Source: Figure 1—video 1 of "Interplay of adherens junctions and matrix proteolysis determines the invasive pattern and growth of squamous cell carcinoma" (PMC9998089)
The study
The authors combine culture experiments, computer simulations and mouse tumours to ask what determines how squamous cell carcinoma cells invade the surrounding matrix and grow.

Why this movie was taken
It is one of four movies in the opening, descriptive part of the study, which follows live tissue from patients. Human head and neck (oral) squamous cell carcinoma was cut into pieces of roughly 1 cubic mm, embedded in a collagen I/Matrigel mixture and filmed by time-lapse microscopy. No genetic change or drug treatment is described. It is a single greyscale panel, apparently phase contrast as in the matching figure; there is no fluorescent marker, so cell types are not distinguished by colour. The methods give one image every 10 min; the file has 329 frames but only about 111 distinct images, so most images are repeated. No clock, scale bar or labels are seen in the frames supplied, and the total duration is not stated.

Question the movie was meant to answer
How do cells from the explant behave in the surrounding matrix over time, and how are they arranged relative to one another?

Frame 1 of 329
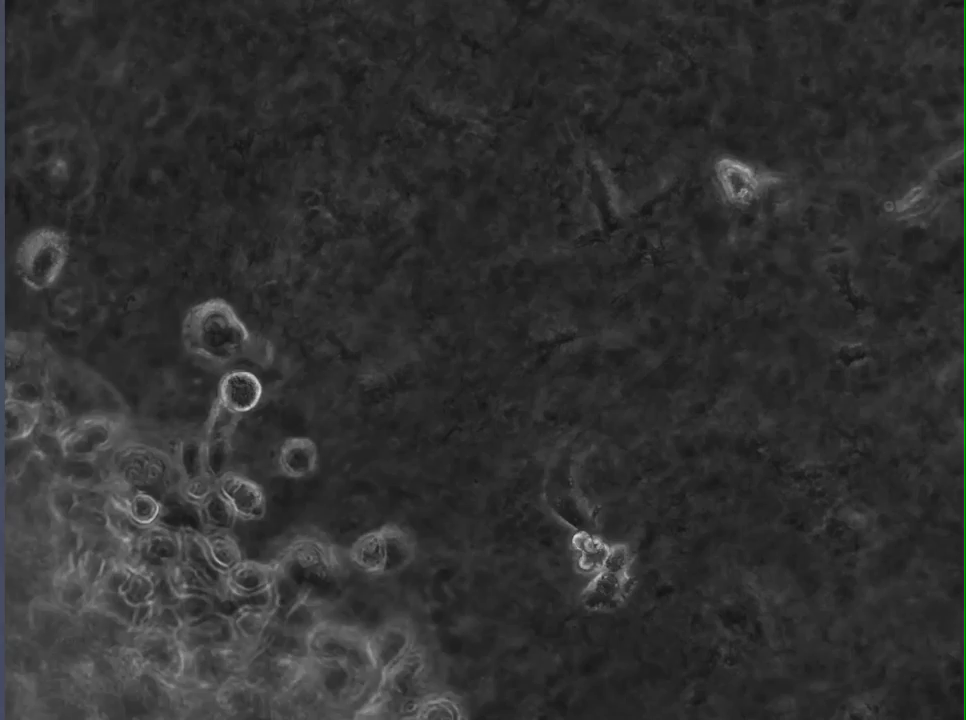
A piece of a patient's oral squamous cell carcinoma sits in a collagen I/Matrigel gel, and the experiment asks whether its cells enter that matrix singly, in files or as broad groups. Such tumours normally mix carcinoma cells, which hold together through cadherin junctions and desmosomes, with fibroblasts and immune cells. In related cultures, fibroblasts can open paths by pulling on and digesting collagen, and carcinoma cells follow; whether cancer cells advance as a thin strand or a wide front depends on adhesion, contractility and matrix breakdown. Nothing here is labelled, so cell identity rests on shape and behaviour.

At the start, the explant is a dense, thick mass whose margin is made of crowded, mostly rounded cells, some touching and some loosely separated. A few round cells already lie in the gel just beyond it, perhaps shed during cutting or recently emigrated. One round, refractile cell sits at the end of a narrow process or strand reaching back to the margin, which could be a cell extension or a path in the gel. Farther out lie a clump of small refractile bodies, possibly dying cells, and a few isolated, more irregular cells. No cohesive invading strand is evident yet, and one frame cannot show who is moving.

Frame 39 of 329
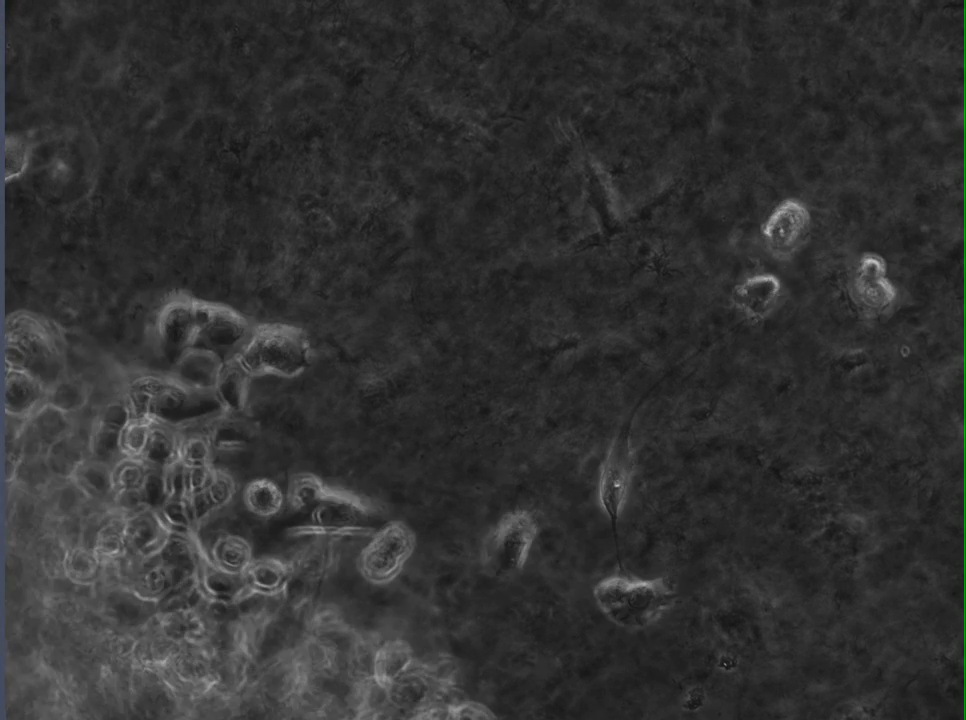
Tumour tissue is alive and rearranging, with cells moving and perhaps attempting division while the main margin advances little. The round, refractile cell at the tip of the strand stays round, then blebs violently and splits into two smaller bodies. One flattens beside the neighbouring cell; the other shrinks and is lost against it within about half an hour, leaving one spread cell in a compact group linked to the explant. Mitotic rounding and cleavage would explain the start, but two lasting daughters are not seen, so failed cytokinesis, overlap or violent blebbing are all possible. Staying together suggests adhesion.

The distant refractile clump also resolves into two bodies that spread and separate, so my suggestion of dying cells now looks wrong; late division is possible. A spindly, perhaps fibroblast-like cell with long processes lies above them.

Single cells in the gel move in different directions, one upward along the explant's flank and another inward from farther out. At the margin, cells briefly form a connected row toward an outlying cell before gaps reopen, so contacts there are being remodelled.

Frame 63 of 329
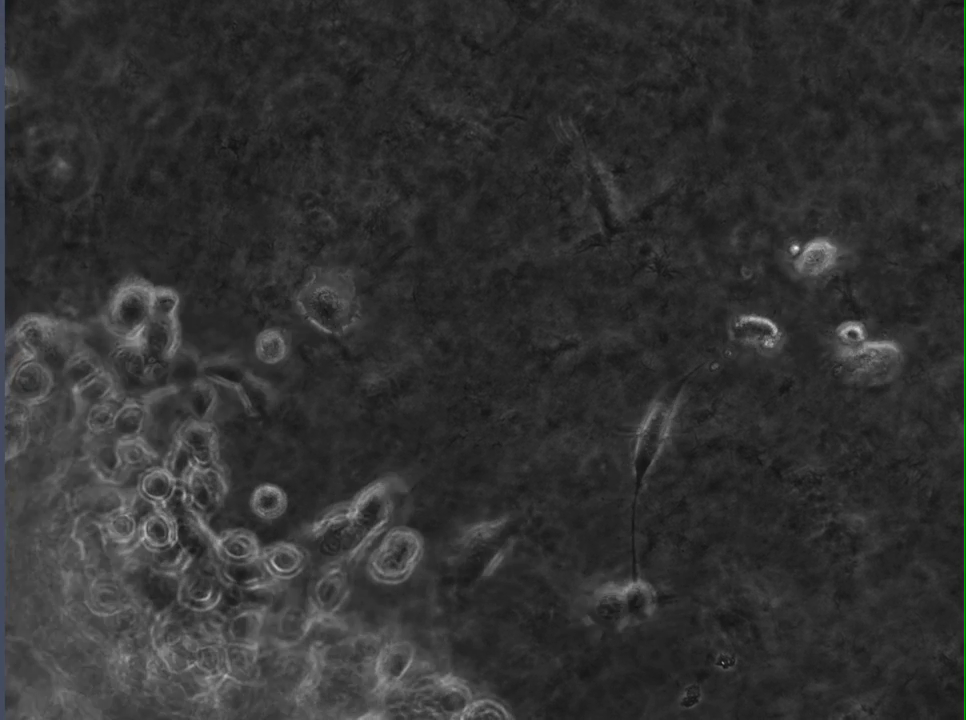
Contacts at the tumour margin are stretching and breaking, so a few cells leave without a strand advancing. The outlying cell beside the upper cluster stays joined by a bridge that thins until only a round cell remains behind it; that pair then separates from the cluster. The outer cell moves into the gel and broadens while the cluster shifts back along the margin. Traction by the outer cell, probably with junction loss, would explain this.

Just below, a margin cell rounds up, elongates, becomes two blebby bodies and gives way to thin, spread profiles, again fitting division. A neighbouring round cell barely moves throughout, so rounding alone does not mark mitosis. At the lower flank, cells draw out side by side into an obliquely aligned group.

In the gel, the fibroblast-like spindle cell advances toward the distant cells, its rear process lengthening yet still reaching the cell behind, which becomes more compact. This suggests traction between them, but no carcinoma cells follow its path.

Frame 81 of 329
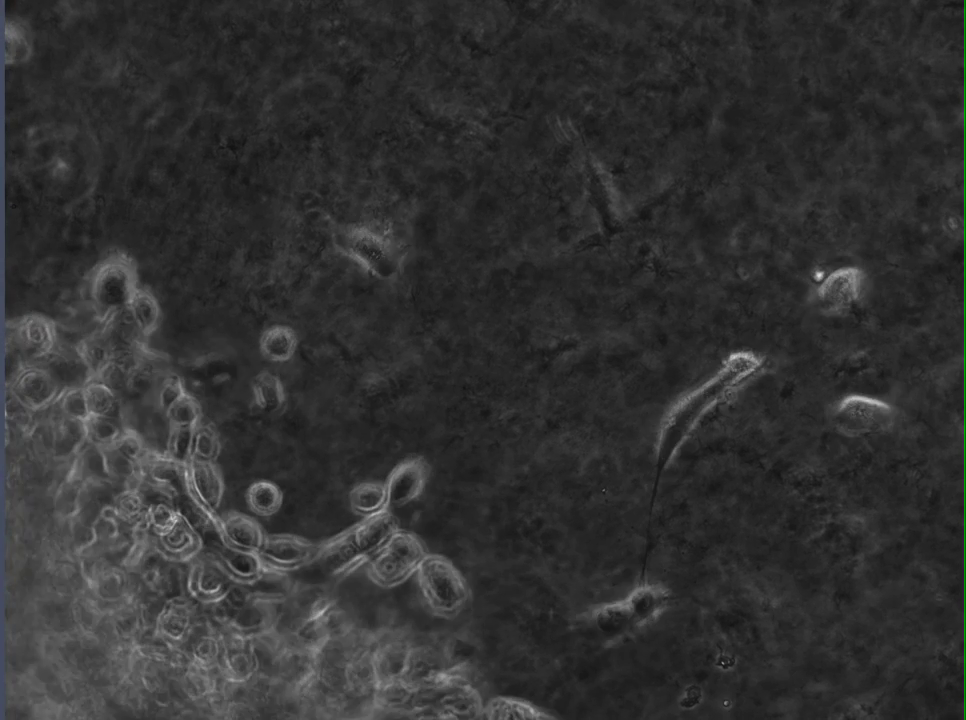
Carcinoma-like cells at the lower flank now form a continuous file while keeping contact with the explant. The rounded margin cells join end to end with the obliquely aligned group, whose outer end now holds distinct, beadlike cells. Junctions that survive elongation, pulled by cells at the free end, would explain this, though adhesion is inferred from shape. The group also grows by recruitment: a spread cell in the gel moves back toward it, rounds up and settles at its side. The file therefore forms partly by gathering cells, not only by outgrowth.

Higher up, the cell that left earlier keeps moving away and elongates, while the small round cell it left behind stays put. Beneath that round cell, one of the two thin profiles from the probable division gives way to a compact, separate body, so both products persist and move apart.

Farther out, a small round body, possibly an immune cell, leaves a larger cell and joins a refractile one. The spindle cell's front then becomes continuous with them; adhesion, overlap or engulfment could explain this. Its rear tether persists while the lower pair re-spreads.

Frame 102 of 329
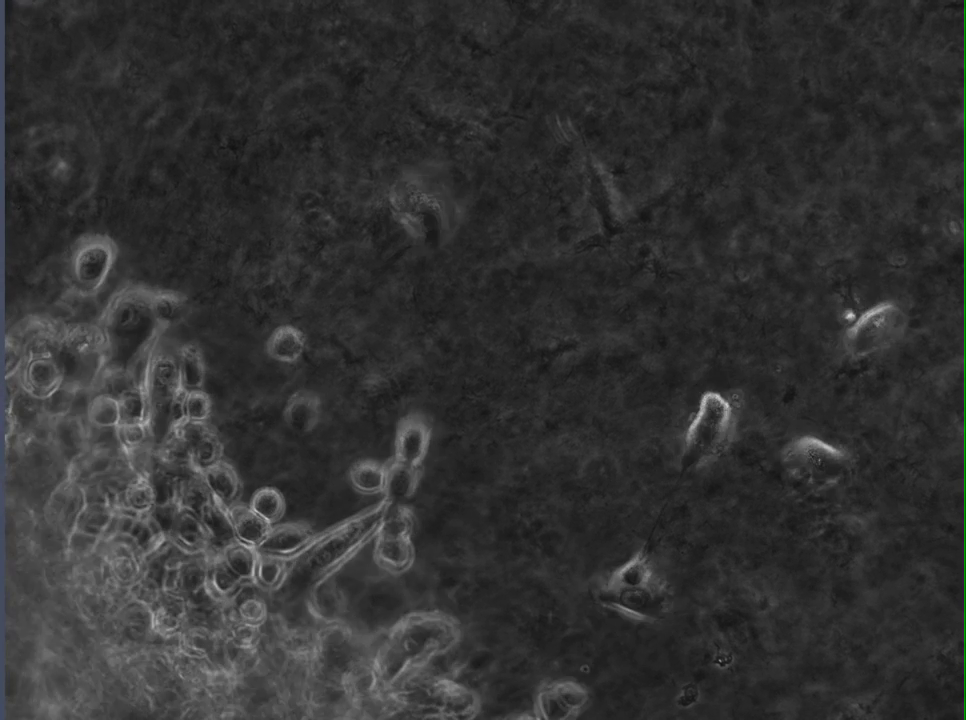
Carcinoma-like cells in the lower file stay joined to the explant, but the file reorganises instead of advancing. Its elongated cells taper into a narrow junction, beyond which the end cells line up crosswise like beads, as if they were pulling or dividing the load at a shared contact. The lowest end cell elongates and leaves the file, probably rejoining the margin below, so this cohesion is selective. The margin also closes up against the long-stationary round cell, so contact can form without that cell migrating.

Higher up, cells draw out into a parallel bundle, a neighbour spreads a broad process into the gel, and the topmost cell gradually loses its bridge and separates. The earlier escapee moves on alone, and another compact cell or pair leaves the lower margin.

The spindle cell withdraws its front and shortens toward its thinning rear tether, consistent with actomyosin contraction. This weakens the earlier idea of lasting attachment ahead, though its lower partners spread again.

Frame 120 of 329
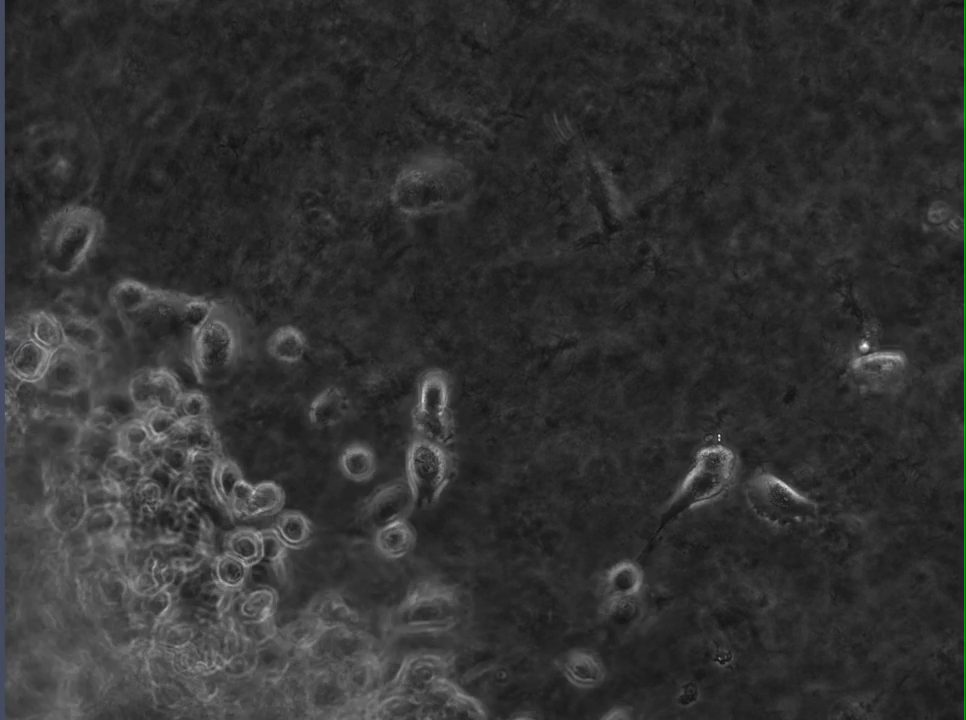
The lower file breaks, and its outer cells become a small group separated from the explant. The long bridging cell abruptly loses its attachment toward the margin and shortens outward into the group it was joined to, so that outer contact probably outlasted the inner one. Stored actomyosin tension would explain the recoil. The freed cell rounds up within the column, then elongates again without dividing. On the margin side, the remaining stretched cell shortens and rounds up. Cohesion is selective here too, as a beadlike cell separates from the column's side.

Higher up, a large cell from the parallel bundle pulls free, rounds up and begins to re-spread beside its neighbour's long process, so that bundle was also temporary. The topmost cell keeps moving away and broadens.

The spindle cell's rear process thickens while its lower partner compacts from a spread shape into a round one, consistent with shifting traction and adhesion; no carcinoma-like strand follows it.

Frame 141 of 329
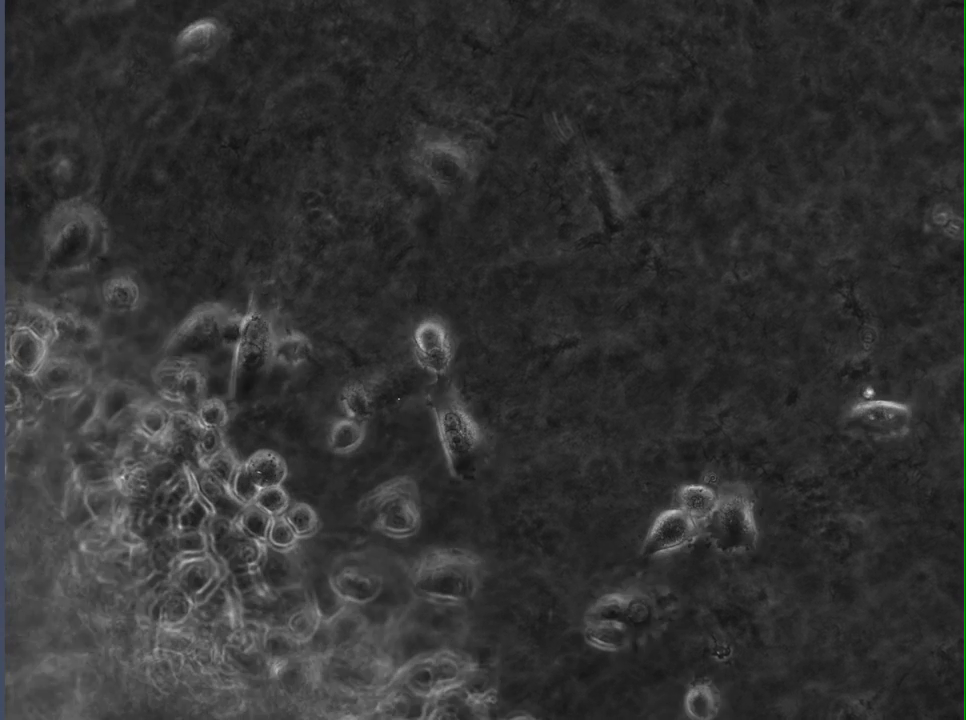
Carcinoma-like cells at the explant's flank pack together instead of sending out another file. Rounded cells that were loosely lined up close their gaps into a compact bud of touching cells still joined to the margin. The long-stationary round cell takes part at last: it and the granular margin cell it touched lose their border, bleb and roll over one another, emerging as one large granular cell and one smaller cell at the bud's tip. Contact may have triggered this rearrangement, but identities are lost during it. Behind the bud, cell outlines sharpen into polygonal borders. Stronger adhesion with cortical tension could explain this, although cells coming into focus may contribute.

The detached column keeps fragmenting: its two upper cells draw together until they overlap as one rounded outline, while the lower one elongates away, leaving at most a thin link. Beside it, two separate cells meet and stay in contact, so the gel population re-forms partnerships as it loses others.

Higher up, the cell with the long process loses that link and rounds up. Its large neighbour elongates, without following it.

The spindle cell's rear tether retracts, finally uncoupling it from its lower partners. Its front and rear then appear as two bodies beside the neighbouring cell, by division or separation of overlapping cells. Below, another cell moves in to join the partners left behind.

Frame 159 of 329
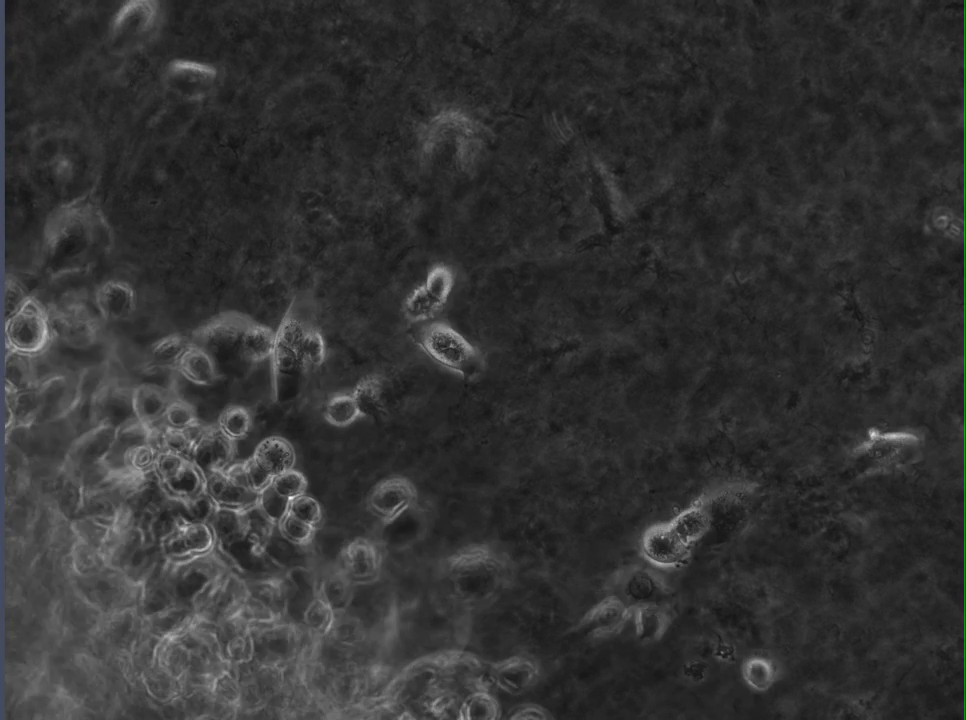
Carcinoma-like cells in the marginal bud keep their contacts while tissue behind them loosens: the polygonal borders round off and gaps open as the bud holds together as a short row. Locally stronger adhesion or a change in cortical tension could explain this, though focus may contribute. The polygonal packing I noted earlier was therefore temporary.

At the upper flank, an elongated cell moves sideways into the gel until it meets a small neighbour, and the broad cell behind it stays in touch. This is a brief, linked advance.

Farther out, the rounded outline made by the two upper column cells narrows and resolves into two adjoining bodies again. They were distinct before they overlapped, so this is a pair uncovering itself, not a division. Their large neighbour, which had elongated away, now moves up behind them and shortens. The dark, spread cell nearby likewise contracts toward its round partner.

The group that contained the spindle cell aligns into a file as one member rounds up, and the cells below extend processes. A tiny refractile body that has long travelled beside the outermost cell touches it again; it is small enough to be a fragment, and is not the round body I called perhaps immune.

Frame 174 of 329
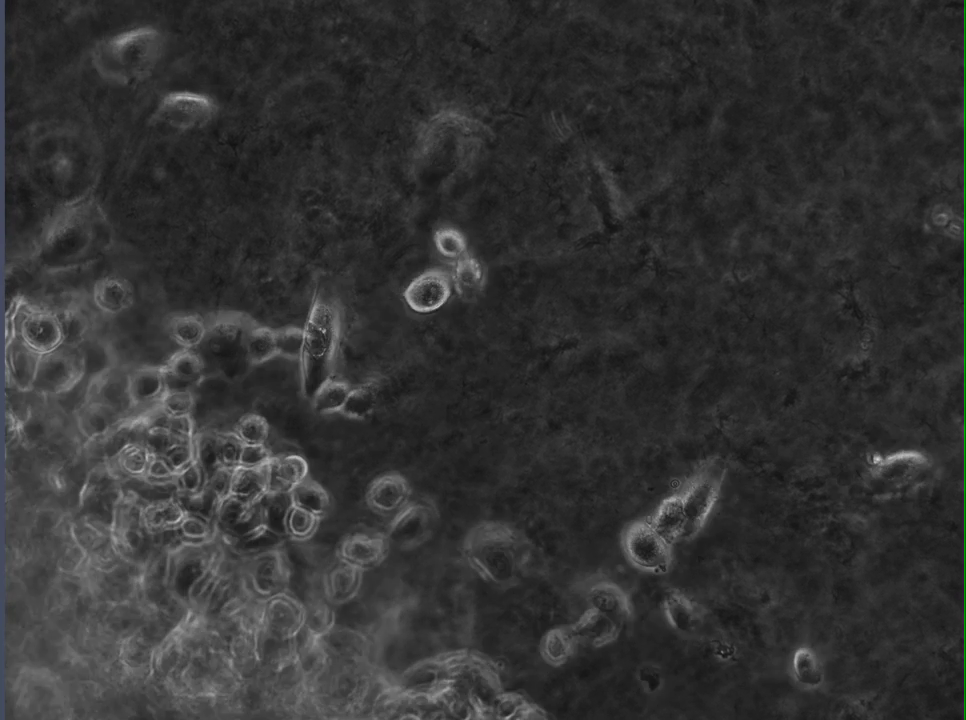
Carcinoma-like cells at the upper flank rebuild a linked file from the explant into the gel, mostly by joining cells already outside. The elongated cell shifts outward and briefly opens a gap from the broad cell behind it. Small, rounded cells or protrusions then bridge that gap, while the elongated cell's lower end meets the round cell and its partner, now a compact pair. Traction plus newly formed contacts would explain this, though overlap in depth could exaggerate continuity.

Farther out, the two upper column cells become clearly distinct while staying in contact, so their junction has outlasted the column's break-up. Their large neighbour swings its long axis round, then shortens and rounds up beside them, suggesting repolarisation followed by cortical contraction.

The marginal bud rearranges without advancing: its large granular cell loses its distinct outline, but the paired end cells stay together. In the distant group, the upper file narrows into three beadlike cells, while the cells below retract their processes, one separating and the others forming a short row.

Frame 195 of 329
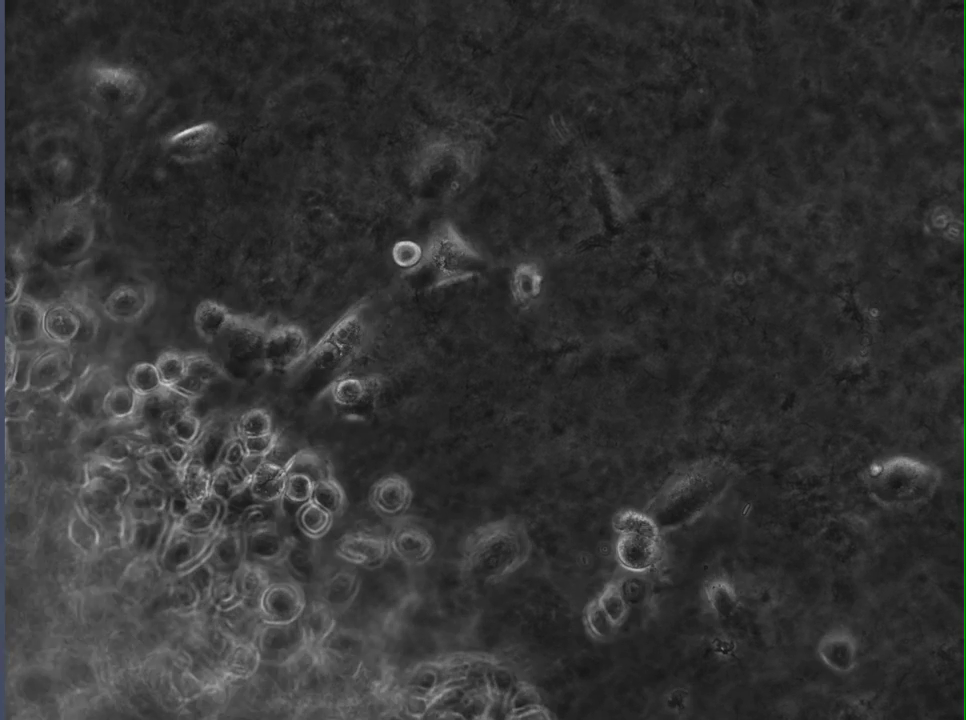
Carcinoma-like cells at the upper flank keep their own links but lose their anchorage to the explant: a gap opens between the small round cell at the file's inner end and the rounded cells on the margin. That cell elongates and then rounds up again, staying attached to the broad cell. The elongated front cell swings outward and leaves the compact pair, whose inner member rounds up as its partner thins. Traction against unequal junctions would explain this, so the rebuilt file was not a stable strand.

Farther out, the large cell moves into contact with the two upper column cells, then spreads into a triangular shape as one moves away and the other becomes round. That pair, joined since the column formed, therefore finally separates.

In the bud, a large granular cell rounds up and then loses its sharp outline without visible daughters, suggesting brief rounding or movement in depth. The end pair persists.

In the distant file, the outer cell lengthens and the inner two compact together, while the cells below briefly extend, then gather beneath them.

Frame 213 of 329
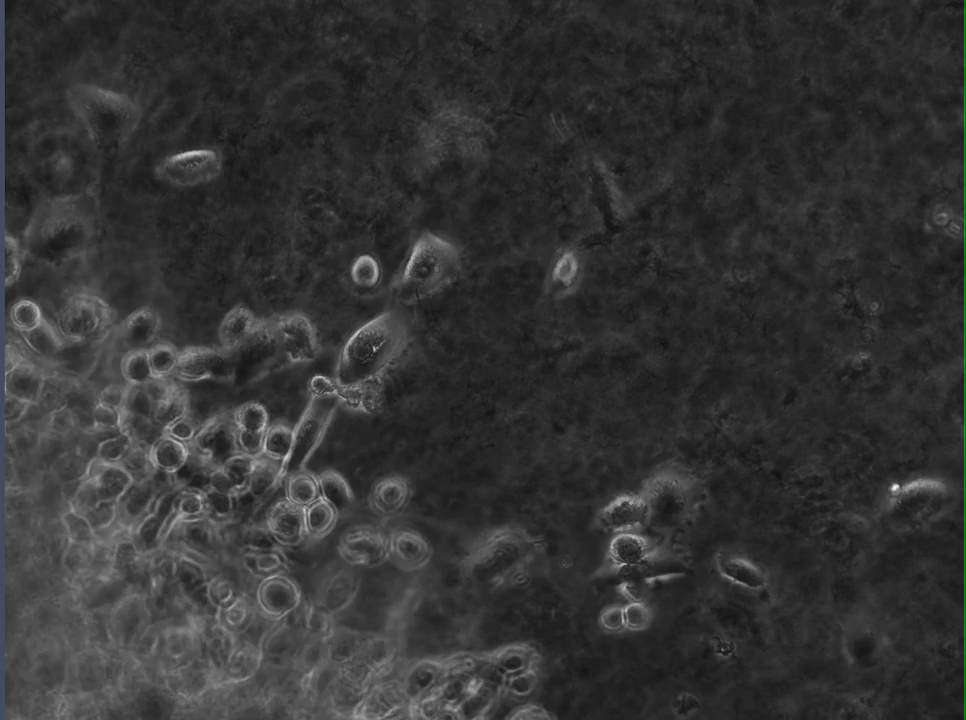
Carcinoma-like cells rebuild a continuous route from explant to gel, now from both ends. An elongated cell slides out of the margin beside the bud, front first, until its tip reaches the compact pair, keeping its tail at the explant; this looks like polarised traction with rear adhesion retained. Meanwhile the front cell stretches from the broad cell to the large outer cell, then loses its inner attachment and shortens outward. A marginal cell stretches to close the gap behind the broad cell, so the lost anchorage was temporary.

The long-round member of the pair abruptly becomes one small body and irregular blebs, by division, apoptosis or squeezing between its neighbours.

In the bud, a granular cell rounds up again but stays single and joins the end pair. Farther out, the two former column cells move farther apart.

In the distant group, the lower pair condenses into one round profile, then becomes two equal, touching bodies, fitting division although overlap is possible. A thin cell extends processes above them.

